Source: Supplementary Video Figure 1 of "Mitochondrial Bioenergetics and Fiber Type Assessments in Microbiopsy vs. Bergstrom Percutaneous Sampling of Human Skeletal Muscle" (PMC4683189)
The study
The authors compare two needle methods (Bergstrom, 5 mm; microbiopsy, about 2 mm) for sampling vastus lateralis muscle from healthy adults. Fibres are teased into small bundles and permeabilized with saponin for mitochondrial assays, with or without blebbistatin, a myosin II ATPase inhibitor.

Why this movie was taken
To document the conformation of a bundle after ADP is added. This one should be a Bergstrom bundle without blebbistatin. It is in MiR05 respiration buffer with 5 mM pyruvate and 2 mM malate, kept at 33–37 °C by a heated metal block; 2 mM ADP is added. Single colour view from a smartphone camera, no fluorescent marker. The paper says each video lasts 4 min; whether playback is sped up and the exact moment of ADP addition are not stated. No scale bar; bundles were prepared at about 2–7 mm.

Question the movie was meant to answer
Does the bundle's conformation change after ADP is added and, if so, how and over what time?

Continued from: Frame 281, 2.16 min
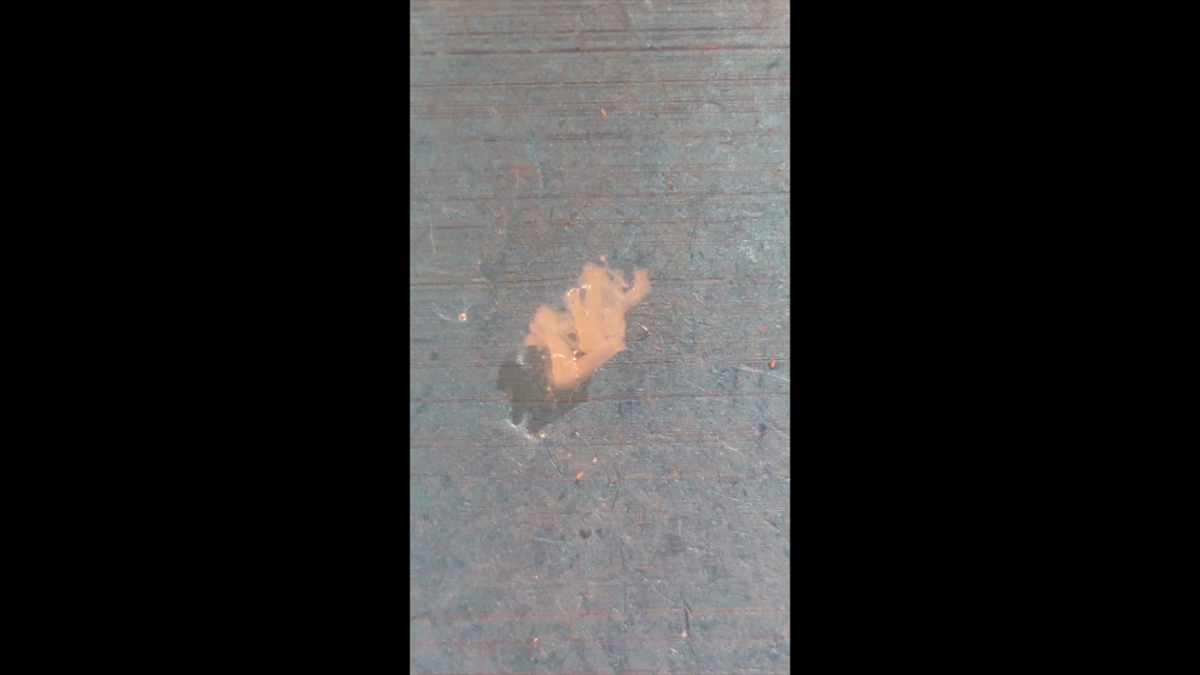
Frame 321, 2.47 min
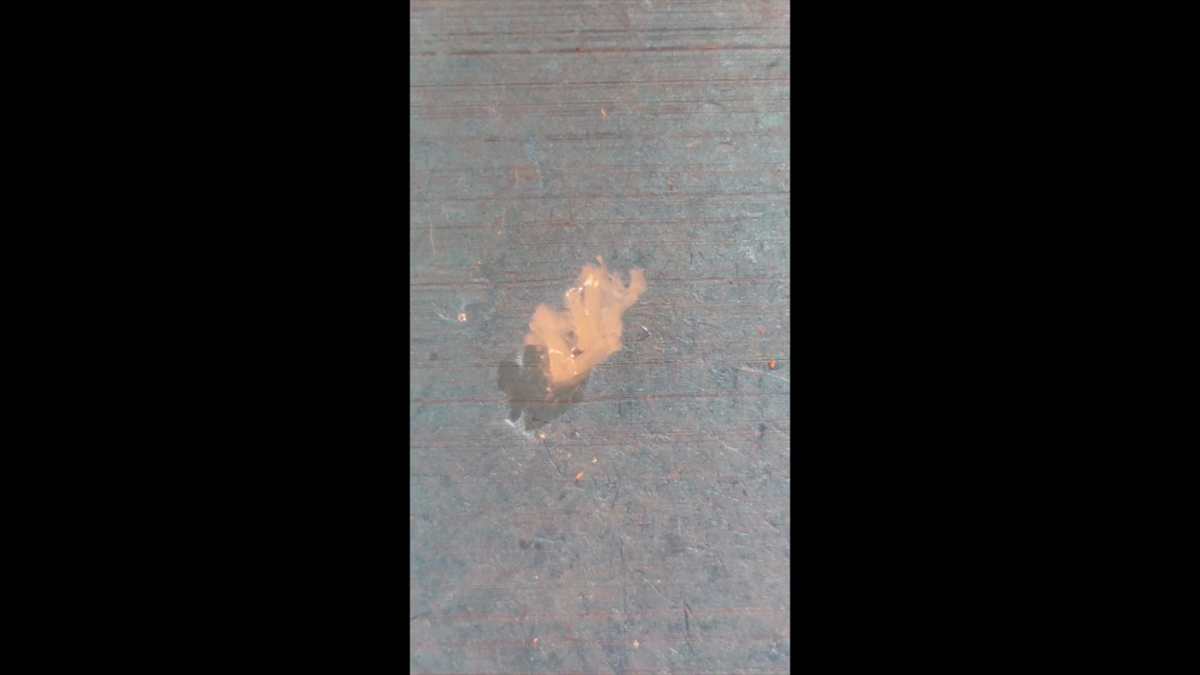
The bundle is still shortening slowly, and a thick part now moves as much as the finest end. The free corner of the V's lower limb draws gradually toward its bend, and the limb loses roughly 5% of its visible length while the bend itself rises. The hook and knobbed stalk shift inward by similarly small amounts, while the opposite side of the bundle stays nearly in place. That pattern is narrowing rather than wholesale drift.

Flow is a weaker control here, because the specks' shadows sweep in the same direction as the hook and limb until about 2.32 min. They then stall and slightly reverse, but the tissue does not follow them back. A slight tilt remains possible.

If the limb is truly shortening, not all of its cross-bridges are locked in rigor; some myosin probably still cycles, with ADP slowing its release and elastic resistance opposing it. The limb has been drawing in at about this rate since before 1.4 min, so this is a sustained contraction rather than a late start. Slow nucleotide exchange in a thick core could prolong it, though the movie cannot show that.

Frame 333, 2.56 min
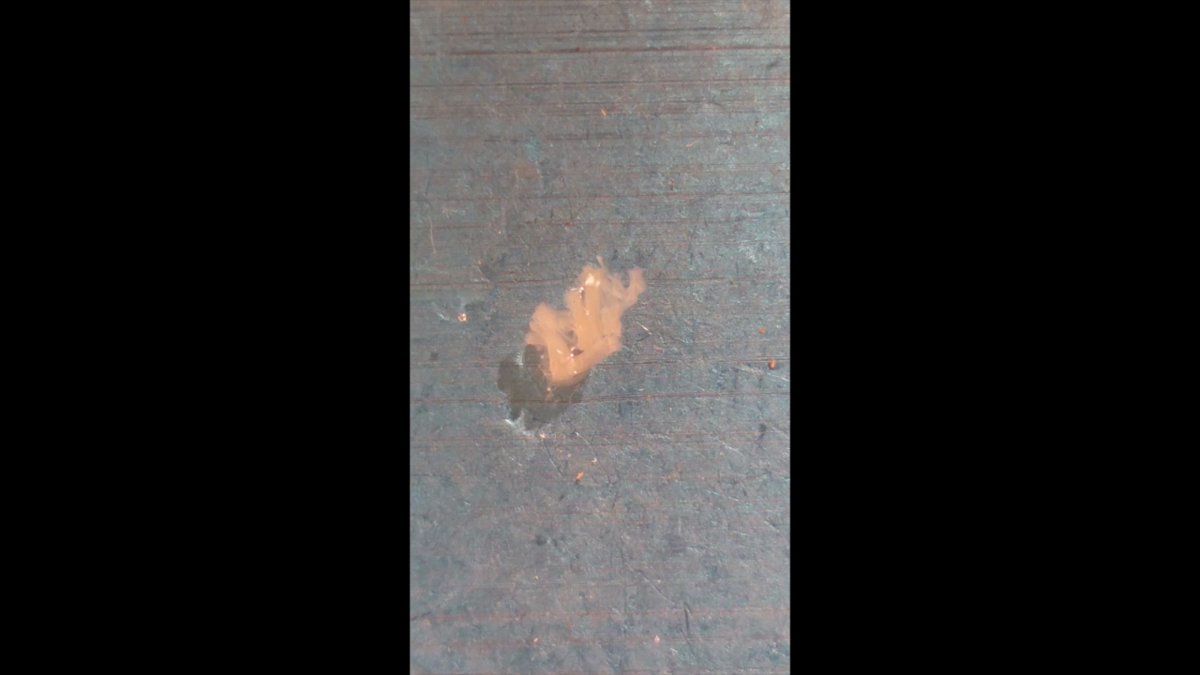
The bundle essentially holds its contracted shape over about five seconds. The hook and the free corner of the V's lower limb may edge inward, but only at the limit of what can be resolved; the knobbed stalk, the upright fascicle and the gaps between the limbs stay as they were. The specks' shadows below drift slowly the opposite way to the hook's earlier withdrawal, yet neither hook nor limb is carried back with them, so the shortening reported at 2.47 min persists.

Underneath, slow cross-bridge cycling or rigor-like attachment remains possible, as does passive retention of length. The mitochondria are probably still converting ADP to ATP, though nothing here reports respiration. The sustained shape matters for that assay: in other permeabilized muscle studies, whether fibres are contracted or relaxed with blebbistatin alters the apparent ADP sensitivity of respiration. After the late movement at 2.47 min, five quiet seconds do not establish a plateau.

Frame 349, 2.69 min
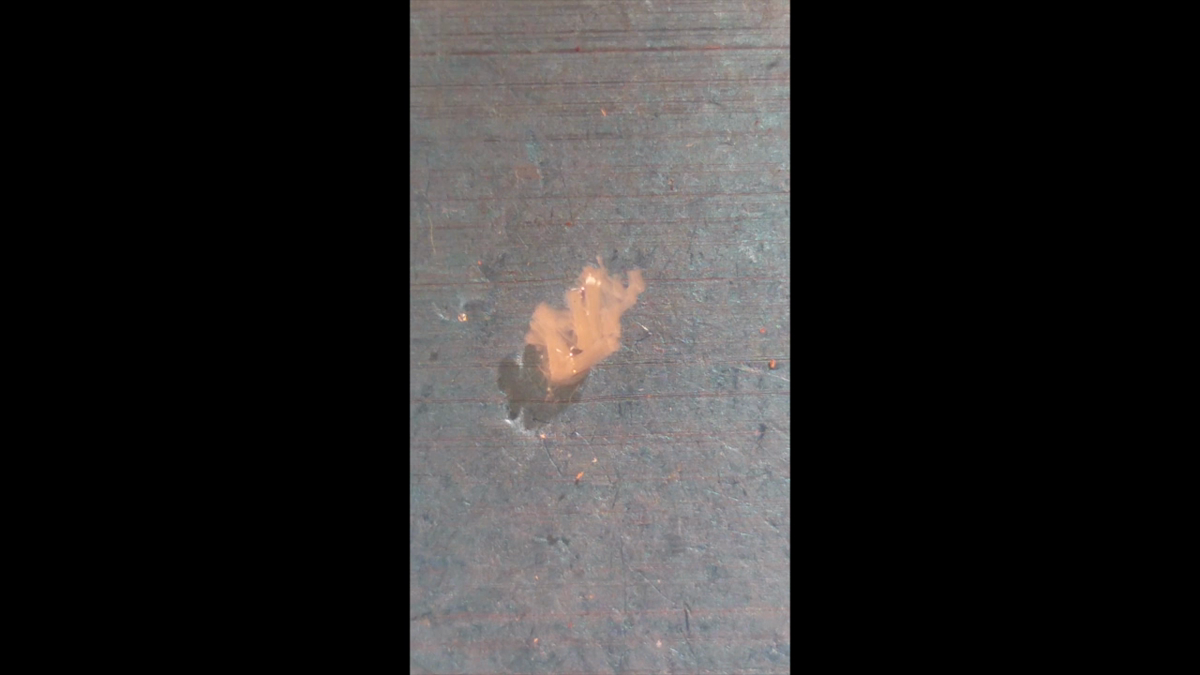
The bundle nearly keeps its shape over these eight seconds or so, but its slow tightening has probably not stopped. The hooked strand edges toward its base and the V's bend and lower corner edge inward, each by about 1% of the bundle's span or less, close to the limit of what can be resolved. The knobbed stalk and the top of the upright fascicle hold their places, and nothing recoils. The specks' shadows below keep drifting slowly opposite to the hook's withdrawal, so weak flow is still not carrying the strand back out.

These movements continue the earlier direction at a similar or slightly lower rate, so a quiet look over a few seconds reflects slowness more than arrest. Probably the remaining cross-bridge pull only slightly exceeds elastic resistance in the shortened sarcomeres and connective tissue, with myosin release very slow in ADP. Rigor-like attachment in some fibres is also possible. Those fibres would hold their length, while others account for the creep.

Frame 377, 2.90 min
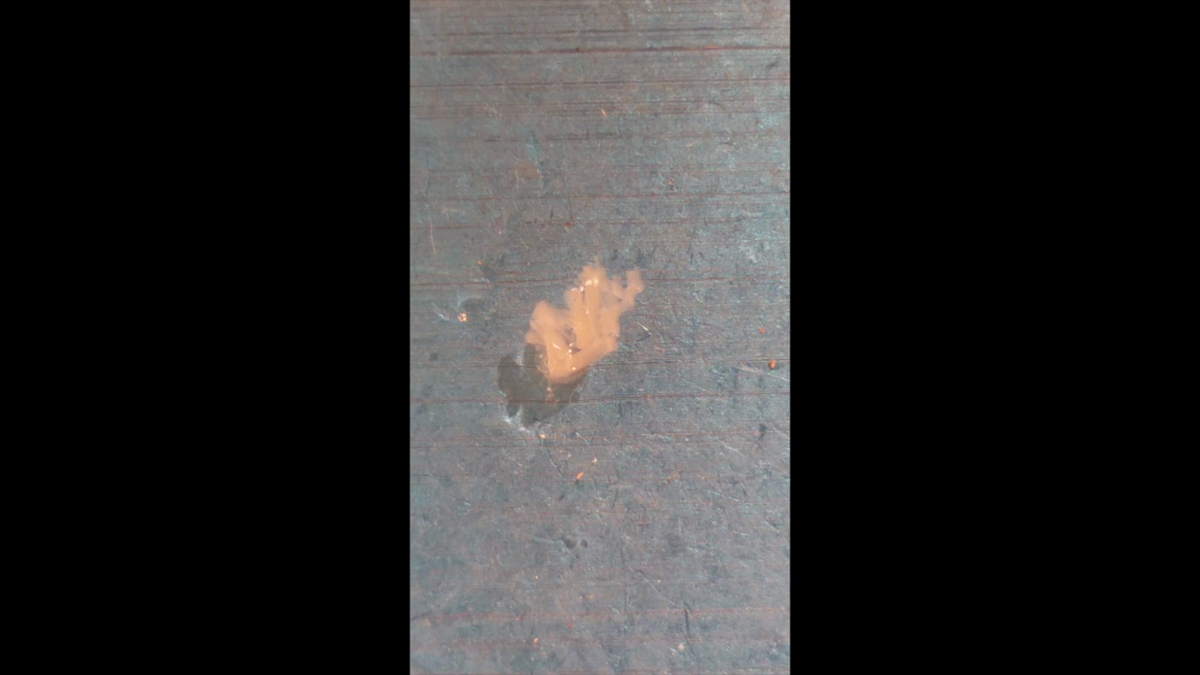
The bundle is still tightening, and the thick V now moves more than the finest ends. Over about twelve seconds its bend rises by about 2% of the bundle's span and the free corner of its lower limb draws in by a little over 1%, so the V closes up. The hooked strand withdraws by less than 1%, and the knobbed stalk grows fainter over the upright fascicle. The upright's top stays nearly still, and no fibre re-extends. Slight tilting could contribute to a change this small.

The specks' shadows drift opposite to the hook's withdrawal until about 2.80 min, then stall and turn away from the bundle. Neither the hook nor the V follows them, so the weak flow does not readily explain the movement.

If the V is truly shortening, some cross-bridges in thick tissue are still cycling nearly three minutes in, probably with ADP slowing their release. Nucleotide reaching a dense core late would also favour thick parts moving last, though that is a guess. Rigor-like bonds may hold the parts that no longer move.

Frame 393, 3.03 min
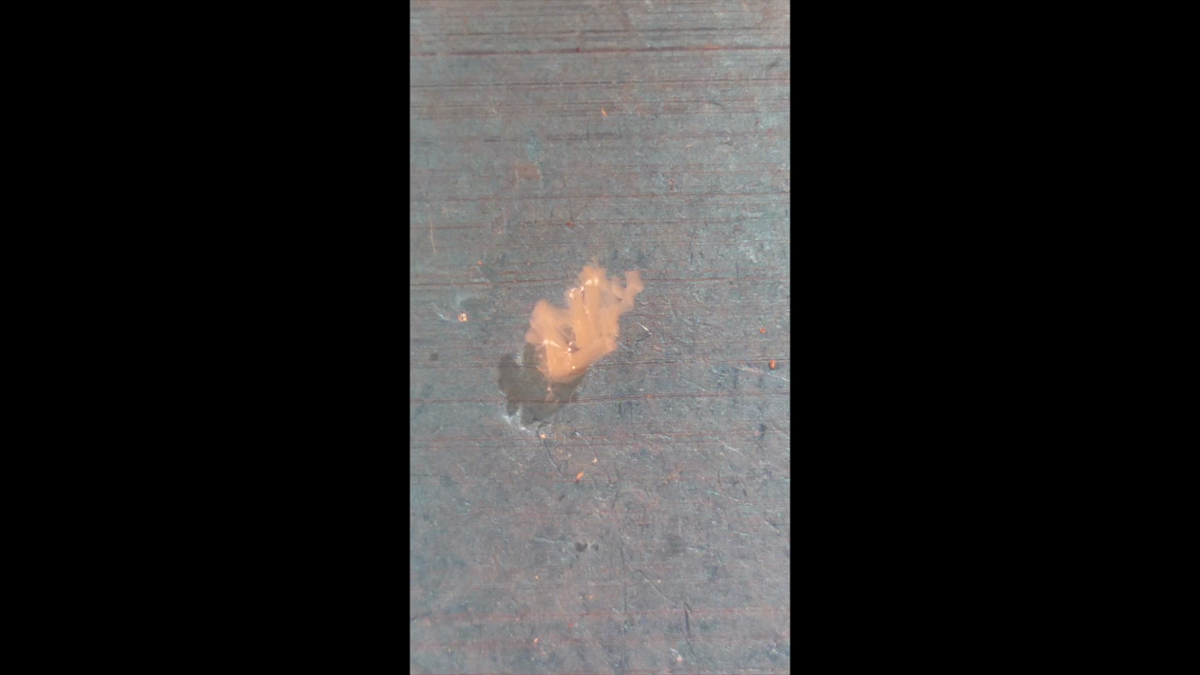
The bundle keeps creeping inward over these eight seconds or so, by about 1% of its span or less. The hooked strand, the V's free corner and its bend each move a little in the same directions as before, at the limit of what can be resolved, and the gaps between the fascicles neither close further nor reopen. The knobbed stalk is now faint but still stands above the upright fascicle. The shadows of loose specks drift slowly opposite to the hook's withdrawal, yet the hook is not carried outward, so its retracted position still does not depend on the fluid pushing it.

Slow shortening is therefore continuing, not finished. Nearly three minutes after the first drop, ADP has probably reached most of the tissue, though a dense core could still be filling. Oxygen may also run short there in this unstirred drop, limiting mitochondrial ATP and leaving more cross-bridges in rigor-like attachment. That is a guess: rising elastic resistance would slow the creep in the same way.

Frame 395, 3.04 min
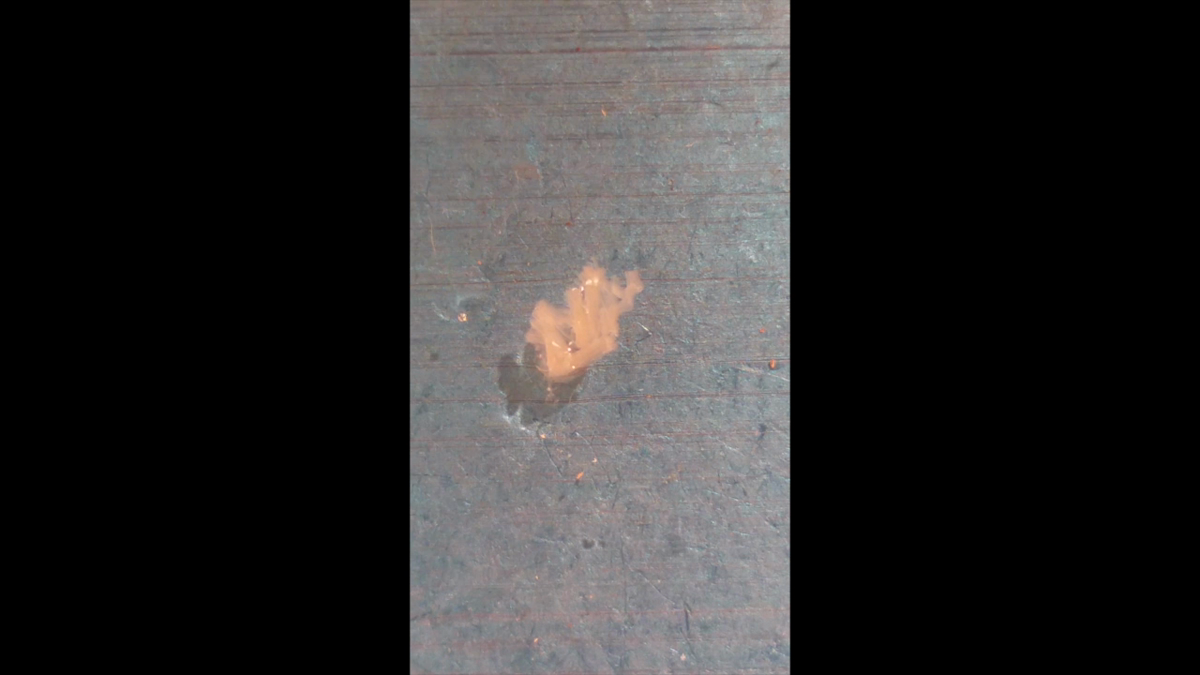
The bundle holds its contracted shape over this half-second or so. The hooked strand, the V and the gaps between its limbs all stay in place. The dimmer glints on the tissue come with a lighting change across the whole scene, so they do not indicate a change in the fibres, and no mixing pattern suggests that more solution was added.

The small specks' shadows below shift a little further, opposite to the hook's withdrawal, while the bundle's own shadow and outline stay put, so any flow is still not moving the tissue.

At the creep rates seen earlier, shortening over so short a time would be invisible, so this says nothing about whether the creep up to 3.03 min has stopped. It rules out only a visible twitch or rapid recoil. Attached cross-bridges, cycling slowly or rigor-like, and slack fibres that simply stay short could all look like this for half a second.

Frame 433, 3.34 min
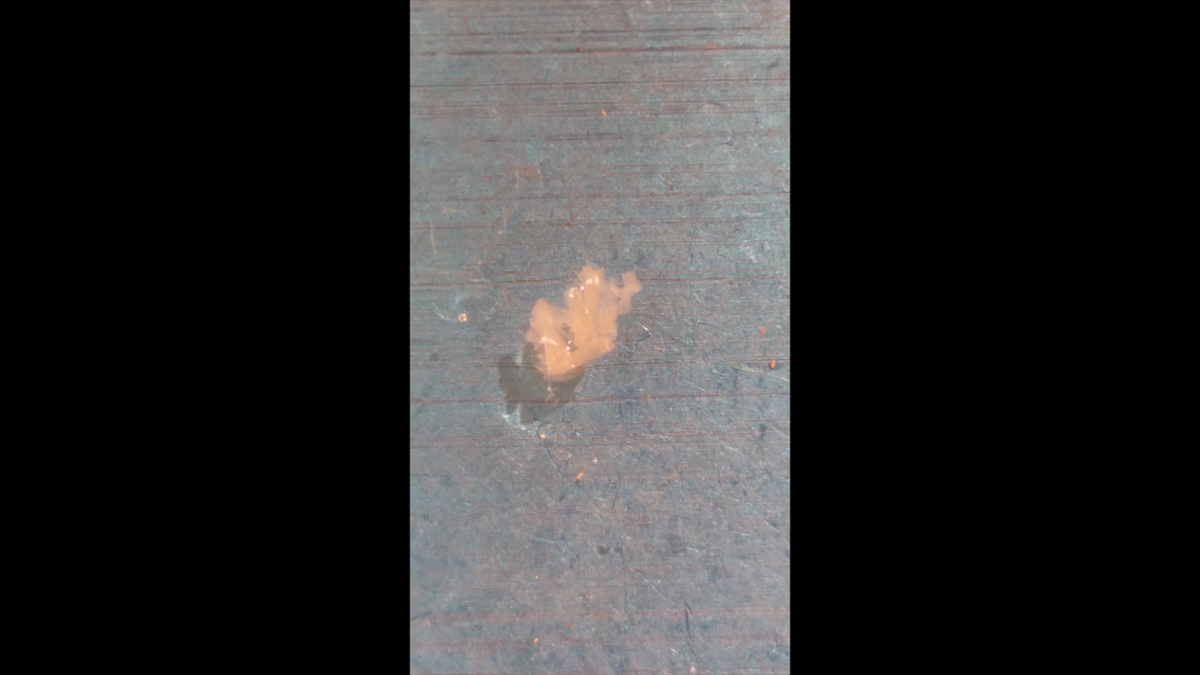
The bundle is still contracting over these eighteen seconds, though more slowly than before. The hooked strand draws toward its base by nearly 2% of the bundle's span. The free corner of the V's lower limb moves in by a little over 1% and the top of the upright fascicle settles by about 1%, while the V's bend has nearly stopped rising. The knobbed stalk, the tail of the folded strand, sinks and fades until it barely stands clear of the upright. Nothing recoils. Slight tilting could account for some of this.

The specks' shadows below the bundle drift intermittently the opposite way to the hook, so weak flow still does not explain the withdrawal.

Thin and thick parts are both still moving, so some cross-bridges in each probably still cycle slowly, with ADP delaying their release. The bend may be the first place where pull is balanced against elastic resistance, or where bonds have become rigor-like; its near-steady position cannot separate these.

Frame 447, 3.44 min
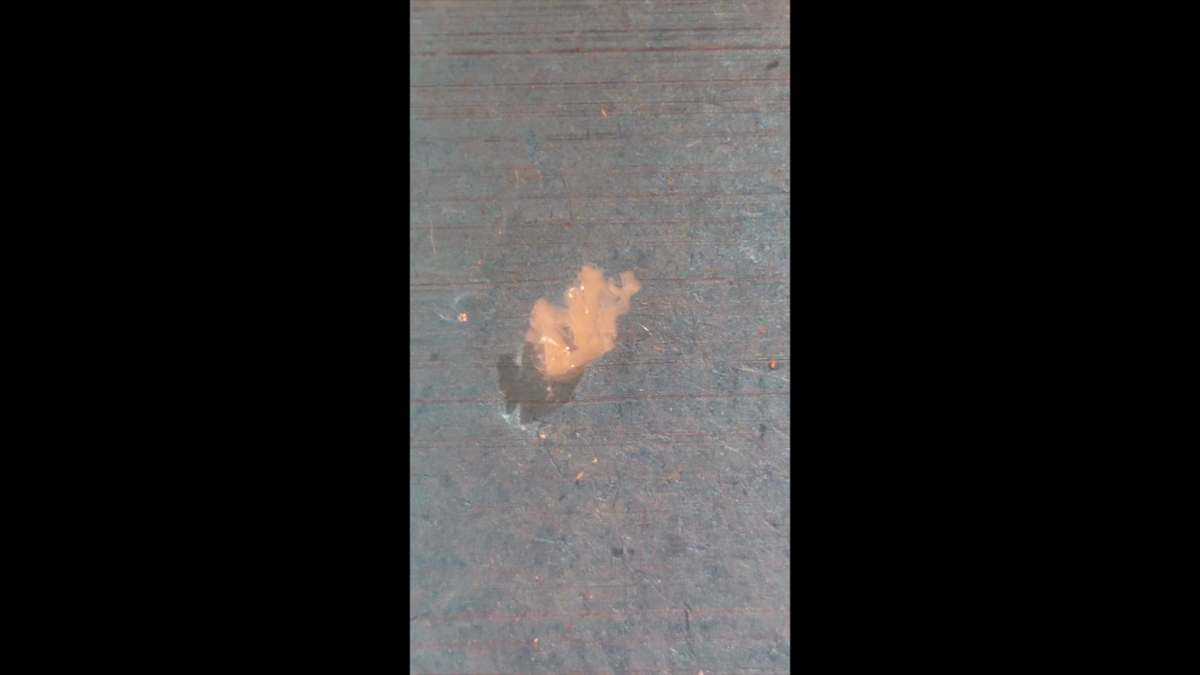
The bundle keeps creeping inward over these six seconds or so, by less than 1% of its span. The hooked strand keeps its upturned tip but moves slightly toward its base, and the free corner of the V's lower limb edges in with it, both near the limit of what can be resolved. The tail of the folded strand no longer stands clear above the upright fascicle, and the V keeps its gaps. Glints on the tissue dim abruptly just after 3.34 min along with the light across the scene, so they do not report a change in the fibres.

The specks' shadows below drift steadily in the direction opposite to the hook's withdrawal, yet the hook is not carried outward.

The hook's rate is about the same as up to 3.34 min, so the finest part shows no sign of stopping. Slow cycling by ADP-delayed cross-bridges would do this, while elastic resistance or rigor-like bonds could hold the parts that barely move. Mitochondria may still be phosphorylating ADP; a slow bundle does not show that respiration has stopped.

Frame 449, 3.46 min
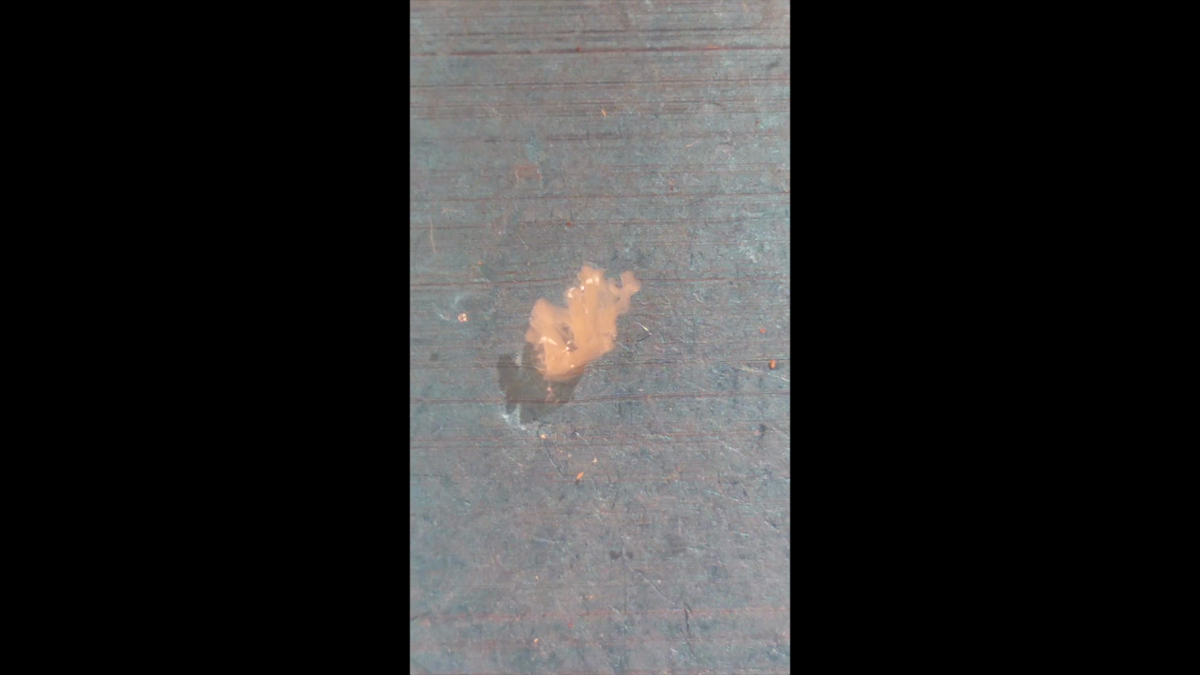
The bundle holds its contracted shape over this second or so. The hooked strand keeps its upturned tip, and the V keeps its limb lengths and gaps. The new glints on the upper fascicle appear as the lighting changes across the whole scene, so they do not show the fibres moving or being wetted afresh, and no mixing pattern points to another addition.

The specks' shadows below shift slightly away from the bundle while its outline stays put, so weak fluid movement is still not reshaping it.

At the creep rates seen earlier, a second is too short to reveal shortening. The interval therefore excludes only a visible twitch or quick recoil and cannot show whether the slow contraction seen up to 3.44 min has ended. Slowly cycling or rigor-like cross-bridges, and slack fibres with nothing to re-extend them, could all look like this for a second.

